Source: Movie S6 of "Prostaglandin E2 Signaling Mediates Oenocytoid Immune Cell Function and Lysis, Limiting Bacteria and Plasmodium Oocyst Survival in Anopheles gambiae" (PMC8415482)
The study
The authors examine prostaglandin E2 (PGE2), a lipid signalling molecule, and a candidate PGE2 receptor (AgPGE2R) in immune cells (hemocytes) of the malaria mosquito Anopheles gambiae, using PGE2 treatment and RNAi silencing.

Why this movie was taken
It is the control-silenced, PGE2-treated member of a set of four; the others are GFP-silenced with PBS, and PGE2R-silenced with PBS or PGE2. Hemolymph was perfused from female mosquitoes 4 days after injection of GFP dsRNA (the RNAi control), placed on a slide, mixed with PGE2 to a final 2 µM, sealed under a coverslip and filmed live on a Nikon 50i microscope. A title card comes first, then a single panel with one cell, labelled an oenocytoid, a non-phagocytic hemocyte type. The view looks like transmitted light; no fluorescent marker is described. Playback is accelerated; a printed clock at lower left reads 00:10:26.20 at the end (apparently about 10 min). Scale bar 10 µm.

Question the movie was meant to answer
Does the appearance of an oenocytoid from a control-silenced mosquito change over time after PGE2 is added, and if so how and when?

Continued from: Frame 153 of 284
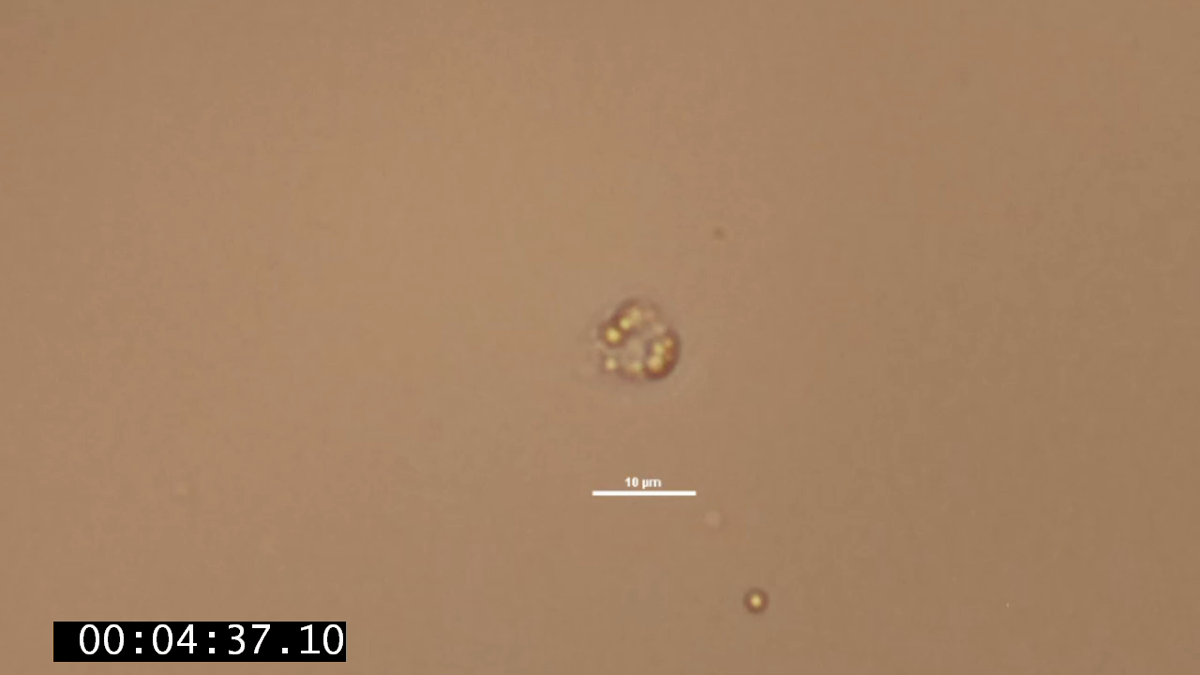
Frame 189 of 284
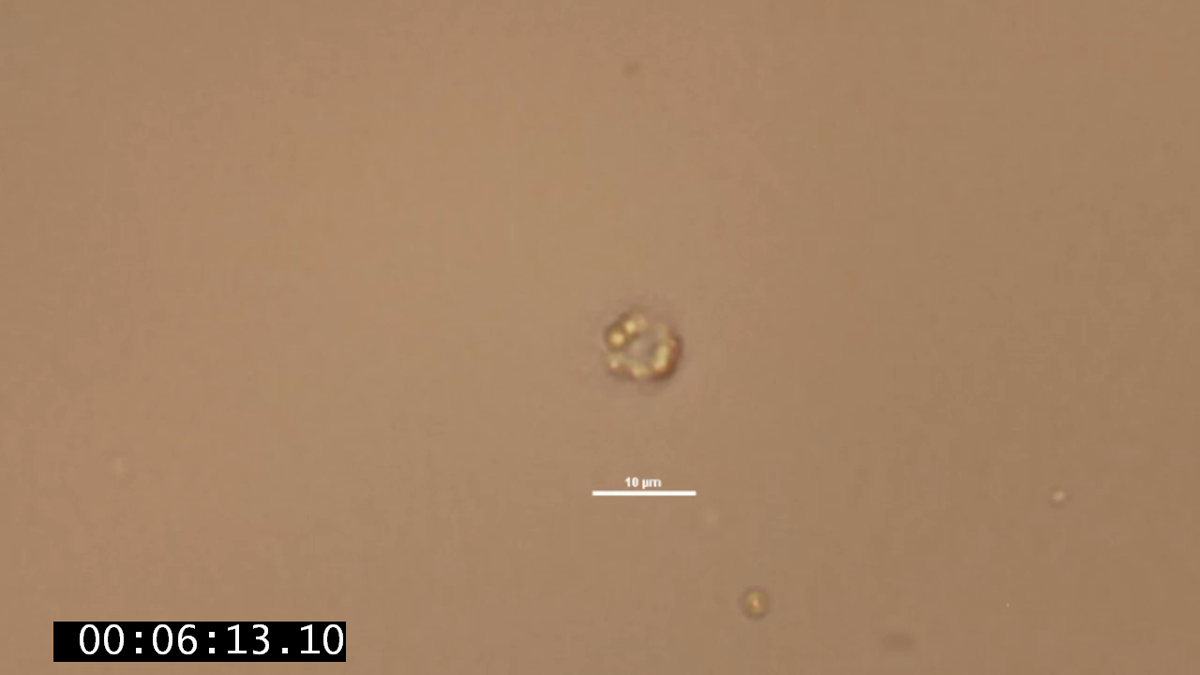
The oenocytoid does not rupture over these 96 seconds; if anything, it draws slightly inward. Its inclusions stay around a pale centre. By about 5:57 to 6:13 the gap on the flattened side is narrower, with the two beads beside it closing from nearly 3 to about 2.5 µm, and the cell has shortened along its upper-to-lower axis from about 8 to 7.5 µm. Mild shrinkage would fit gradual loss of fluid or cytoplasm, with residual cortex pulling the inclusions together. However, the stationary particle blurs from about 5:25, so focus drift could account for part of the change.

The upper far border fades around 5:09 to 5:25 and looks more joined by 6:13, which is therefore not good evidence of membrane opening and repair. The inclusions are still retained and do not scatter. That fits a slow or finished leak from a cell whose cortex still holds, more than one that is breaking into fragments. No discharge is visible, and a PGE2 effect still cannot be separated from handling damage in this cell alone.

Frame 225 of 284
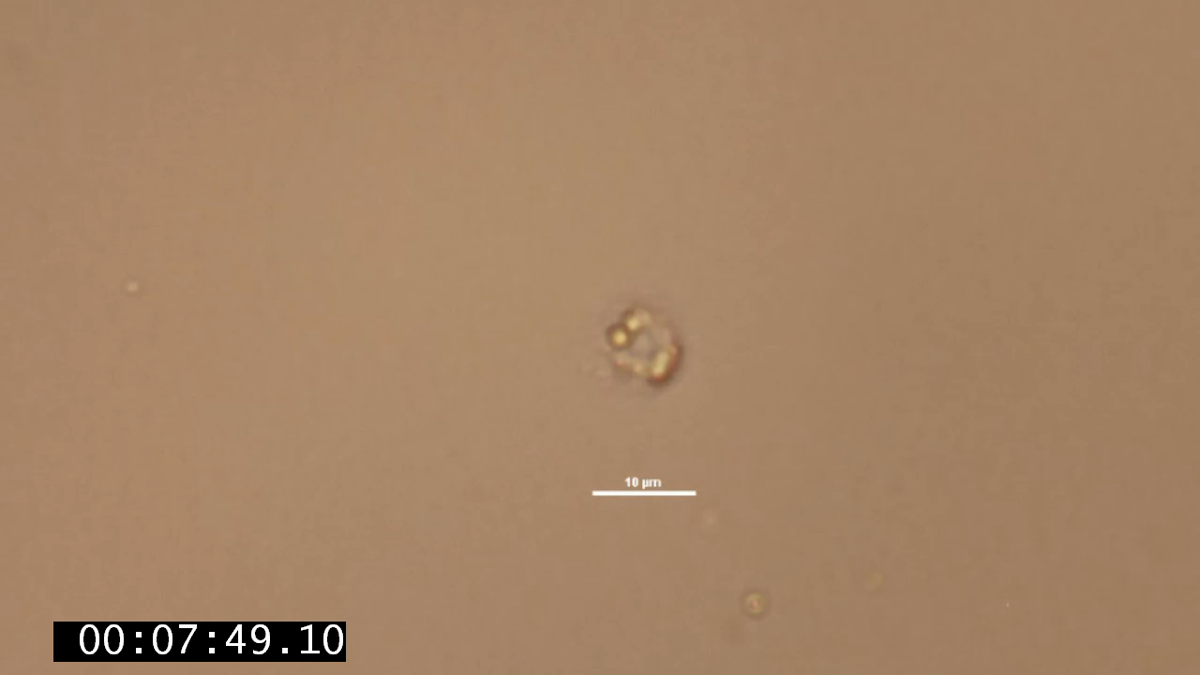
The oenocytoid keeps most of its inclusions and does not burst, but the lower part of its flattened side looks weaker by the end. At 6:29, when the stationary particle comes briefly into sharp focus, the cell shows many separate beads within a largely rounded outline, so its contents had not dispersed by then. Its appearance then stays similar until about 7:33. By 7:49 the beads at the lower flattened corner have faded and the border there is indistinct, with faint material just outside, while the upper pair and the far-side cluster remain prominent.

The particle also pales late on, so focus may account for some of this fading. A local leak or bleb at the same weak site is still the likeliest biological reading, with residual cortex probably holding the remaining inclusions. The cell spans about 7.5 µm from top to bottom, so the shrinkage I suggested earlier has not continued. No discharge of prophenoloxidase or other contents can be traced.

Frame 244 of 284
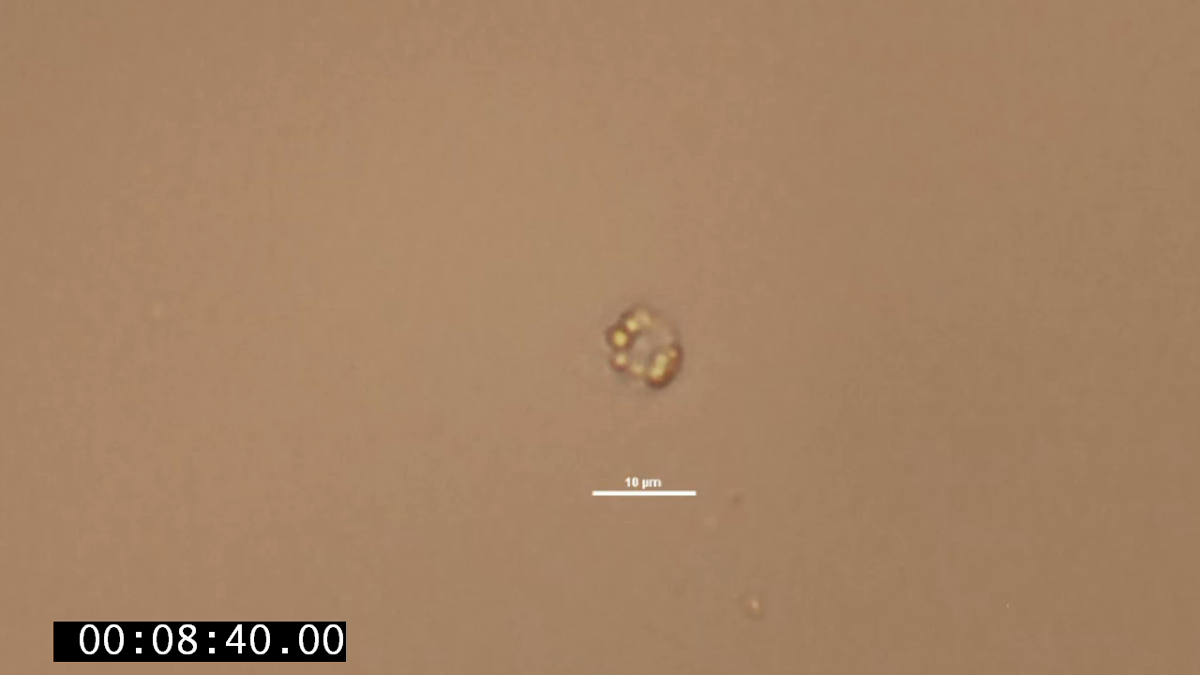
The oenocytoid keeps its inclusions and shows no further breakdown over these 51 seconds. By 8:05 the beads at the lower flattened corner are distinct again, just as the stationary particle sharpens, and they are still there at 8:40 although that particle has blurred again. The fading I described at 7:49 was therefore mostly a focus effect, not a worsening leak at that corner.

The cell stays about 7.5 to 8 µm across, with a ring of separate inclusions around a pale centre and an uneven border on the flattened side. Holding this state for minutes fits an early, partial loss of cytoplasm that has since stalled, with residual cortex probably keeping the inclusions in place. An intact cell with rearranged contents would look similar, since membrane permeability is not measured here. No discharge is visible, so any PGE2 effect in this cell looks limited and gradual, and complete lysis has not occurred.

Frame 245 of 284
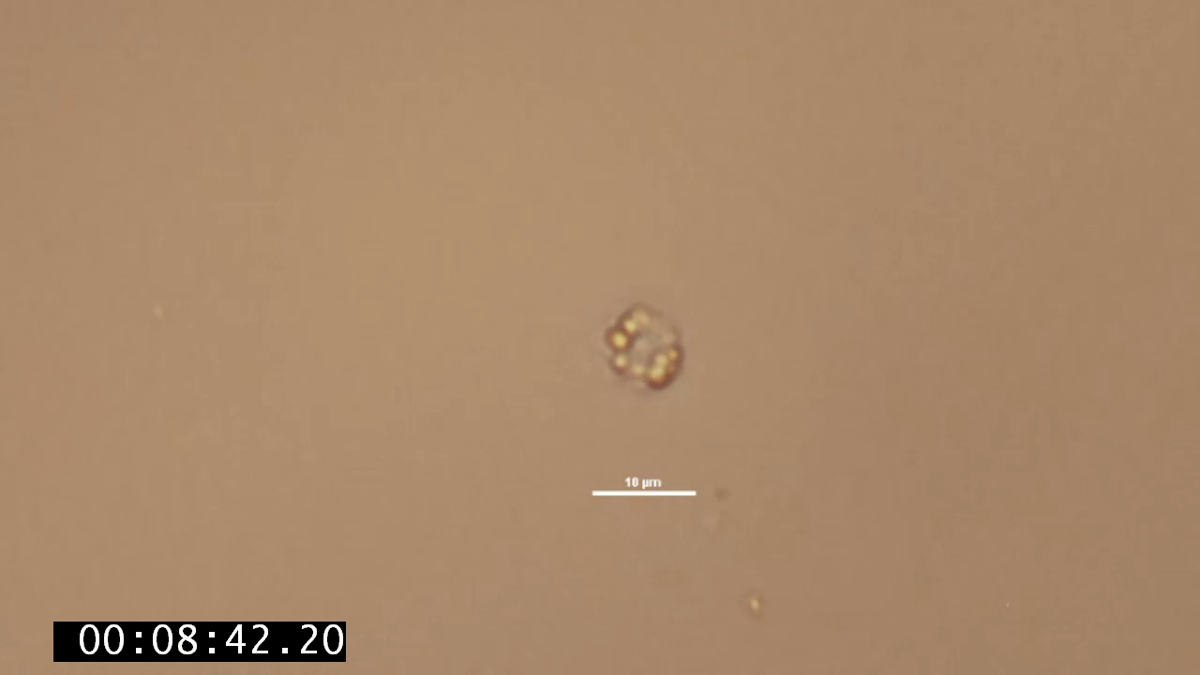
The oenocytoid does not visibly change over these 2 seconds, so the partial, stalled state described at 8:40 still holds. Its inclusions keep the same ring, with the heavier groups on the flattened side and the lower far side, and its span stays near 7.5 to 8 µm. The thin border over the upper far shoulder and some faint texture in the pale centre show a little better, but the stationary particle sharpens at the same moment, so this is a focus gain and not membrane repair or refilling.

That texture suggests the centre is not simply empty, and some of its earlier paleness may have been optical, which slightly weakens the case for extensive cytoplasm loss. A free particle below the cell shifts about 1.5 µm, slightly toward it, while the inclusions stay put, so they are probably still held by cortex or cytoplasm. No discharge is visible.

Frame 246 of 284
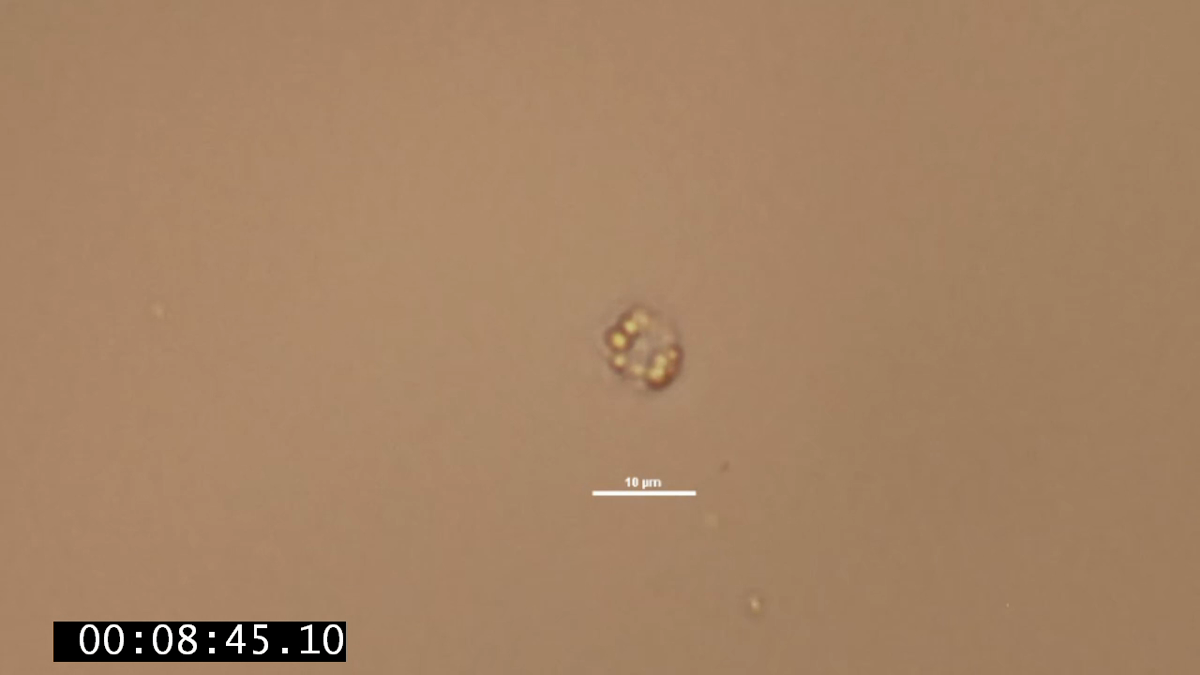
The oenocytoid does not visibly change over these 3 seconds, so its partial, apparently stalled state persists. The same inclusions form a ring along the flattened side and the lower far side, around a centre that still shows faint texture. The border remains uneven on the flattened side, and the span stays near 7.5 to 8 µm, with no new bleb, swelling or loss of contents.

A free particle below the cell moves almost 3 µm, roughly toward the level of the cell, so the fluid is still mobile and this particle is not something the cell has shed. The inclusions stay put meanwhile, which again suggests that cortex or remaining cytoplasm holds them. The slight darkening of the empty background is a lighting or exposure change and gives no sign of released material or melanin. Any PGE2 effect is therefore not advancing on this timescale.

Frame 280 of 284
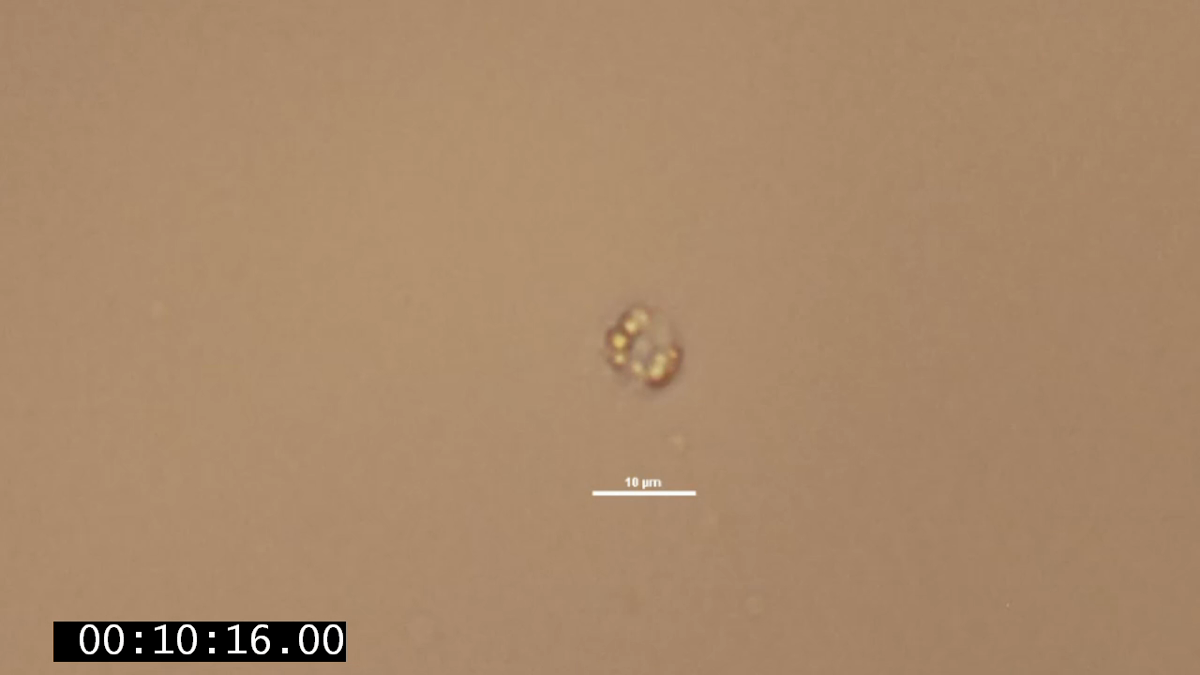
The oenocytoid persists in its partly emptied state to 10:16, without bursting or scattering its inclusions. The beads along the flattened side and in the lower far cluster nearly keep their places, and the span remains about 8 µm. By the end the border across the upper far shoulder is nearly lost, so the ring looks open there. The stationary particle has almost vanished, but the cell's own beads stay sharp, so general defocus is a poor explanation. The shoulder may have thinned further. It has faded and returned with small focus shifts before, however, so a new membrane opening is not established.

The particle now about 10 µm from the cell's centre appears to be the free one seen below the cell at 8:45; it drifted closer and settled by about 9:20. It came from outside and gives no evidence of discharge.

Taken together, the cell went from compact to a beaded ring with a paler centre, mostly within the first four minutes, then changed little. That fits loss of soluble cytoplasm, with residual cortex probably holding the inclusions. PGE2 signalling could have triggered it, but no burst is seen, and attributing the change to the receptor needs comparison with other cells.

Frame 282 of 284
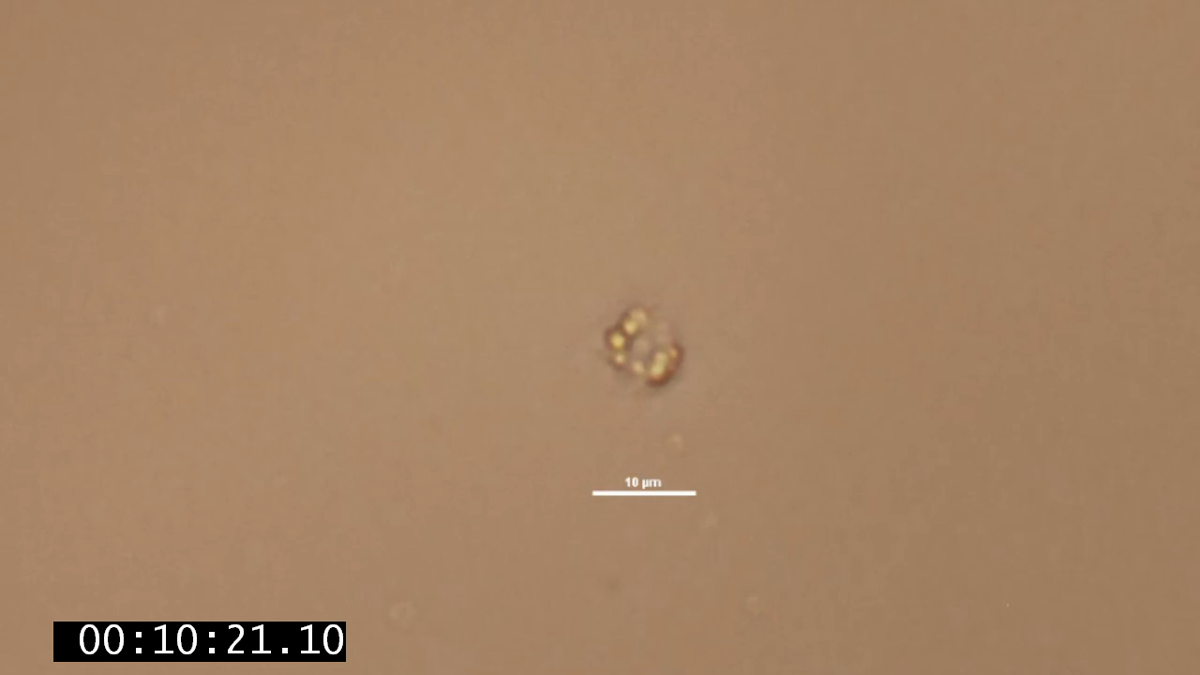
The oenocytoid does not visibly change over these 5 seconds, so its partly altered state is holding to nearly the end of the recording. The beads along the flattened side and in the lower far cluster keep their places around the pale centre, and the span stays near 7.5 µm, with no new bleb, swelling or collapse.

The upper far shoulder is still very faint, but a slight trace of border can be made out across it. It therefore has not opened further, and thin membrane or cortex probably still spans it. The inclusions do not spill through this apparent gap, which fits that reading, although they could also be held by residual cytoplasm.

The slight darkening of the whole field is a lighting change and does not indicate melanin formation. Whatever altered the cell earlier, PGE2 signalling or handling stress, is not visibly driving it toward full lysis now.

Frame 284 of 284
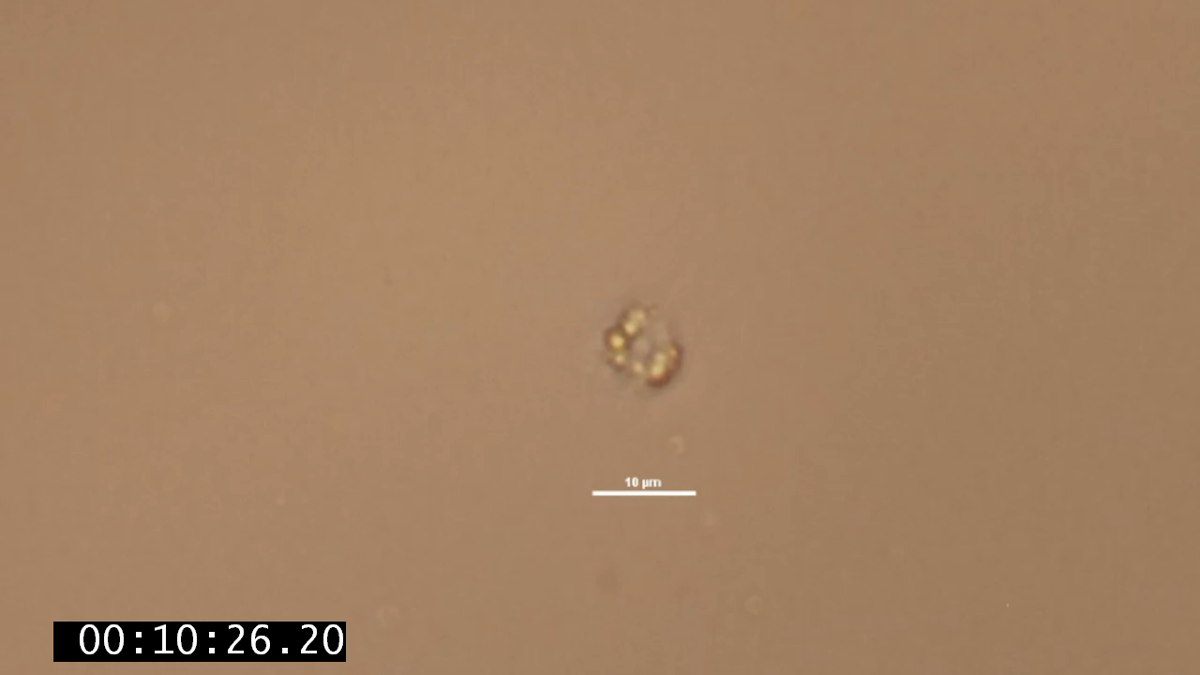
The oenocytoid does not visibly change in these last 5 seconds, and the recording ends with a beaded, partly open-looking ring. The inclusions stay along the flattened side and in the lower far cluster, the span is still about 8 µm, and only a faint trace crosses the upper far shoulder.

So the cell's appearance did change after PGE2 was added: its flattened border notched from about 0:40 and was ragged by 2:08, its upper far border thinned over the same time, and its interior paled mainly between about 1 and 3.5 minutes. Little progressed afterward. I leaned too far toward a limited, stalled response: a cell whose membrane had already failed, losing soluble cytoplasm while inclusions stayed trapped in residual cortex, could also look this static. Lysis without an explosive burst therefore remains possible, and would offer a route for prophenoloxidase release, but neither membrane permeability nor released enzyme was measured. Whether PGE2 acted through its receptor, or handling caused the change, cannot be decided from this cell.

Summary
Oenocytoids circulate in hemolymph and, in many insects, store prophenoloxidases, which they are thought to release by rupturing. In the moth *Spodoptera exigua*, PGE2 triggers this lysis through a G protein-coupled receptor and needs an ion cotransporter [PMC7912528]. GFP dsRNA should leave AgPGE2R intact, so this cell could respond the same way.

The oenocytoid was compact, about 7.5 to 8 µm across, for the first half-minute. Its flattened side notched from about 0:40 and was ragged by 2:08, while the upper far border thinned. Its interior paled mainly between about 1 and 3.5 minutes, and the inclusions moved apart into a peripheral ring of beads. With focus matched to the first seconds, the interior had lost more than half its contrast by 4:37. The ring then persisted to 10:26 at about 8 µm with only small shifts: two beads on the flattened side drew closer, from nearly 3 to about 2 µm, by 8:40.

The cell probably lost soluble cytoplasm through a weakened membrane while residual cortex held the inclusions. That could be partial injury or completed lysis without a burst. No discharge was seen.

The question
Yes, the oenocytoid's appearance changed after PGE2 was added. Its border became notched and ragged by 2:08 (frame 97), and its interior paled with the inclusions left at the periphery by 3:44 (frame 133). This arrangement persisted at 4:37, 8:42 and 10:26 (frames 153, 245 and 284). The change was gradual, with no burst or marked swelling.

The movie answers the question only in part, because filming began after PGE2 was mixed in and neither rupture nor prophenoloxidase release is measured. In the companion movies, one cell each, the GFP-silenced cell in PBS stayed round with an unbroken dark border for over 10 minutes, which supports a PGE2 effect. But the PGE2R-silenced cell in PBS also slowly paled and lost border contrast, and the PGE2R-silenced cell in PGE2 broke down into clumps. So these films alone do not show that the change requires AgPGE2R; incomplete knockdown, handling damage and cell-to-cell variation all remain possible.

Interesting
1. The inclusions stayed in a ring while the interior paled. Cortex, organelle membranes or remaining cytoplasm may trap them during a leak. In the companion film of an unsilenced cell in PGE2, contrast dropped within seconds and left a faint outline around clumped granules, so an emptied cell can keep its outline and inclusions. Confidence is high for retention, low for the cause. Test: an impermeant DNA dye, a preloaded cytosolic dye, and lipid and prophenoloxidase staining.

2. The flattened side and upper far shoulder weakened early, while the lower far border stayed thick. These may be weak points in membrane or cortex, or sites without inclusions to thicken the edge. Confidence is moderate for the asymmetry, low for the mechanism. Test: membrane and actin dyes with focus-stabilized z-stacks, comparing PGE2 with PBS across many cells.

3. The PGE2R-silenced cell in PGE2 broke down at least as far as this one. PGE2 might act through another receptor, knockdown might be incomplete, or cells may fail after perfusion regardless. Confidence is high for that one cell, low for the reason. Test: blind scoring of many cells per group with a permeability dye, receptor staining in the same cells, and PGE2 added by perfusion during filming.

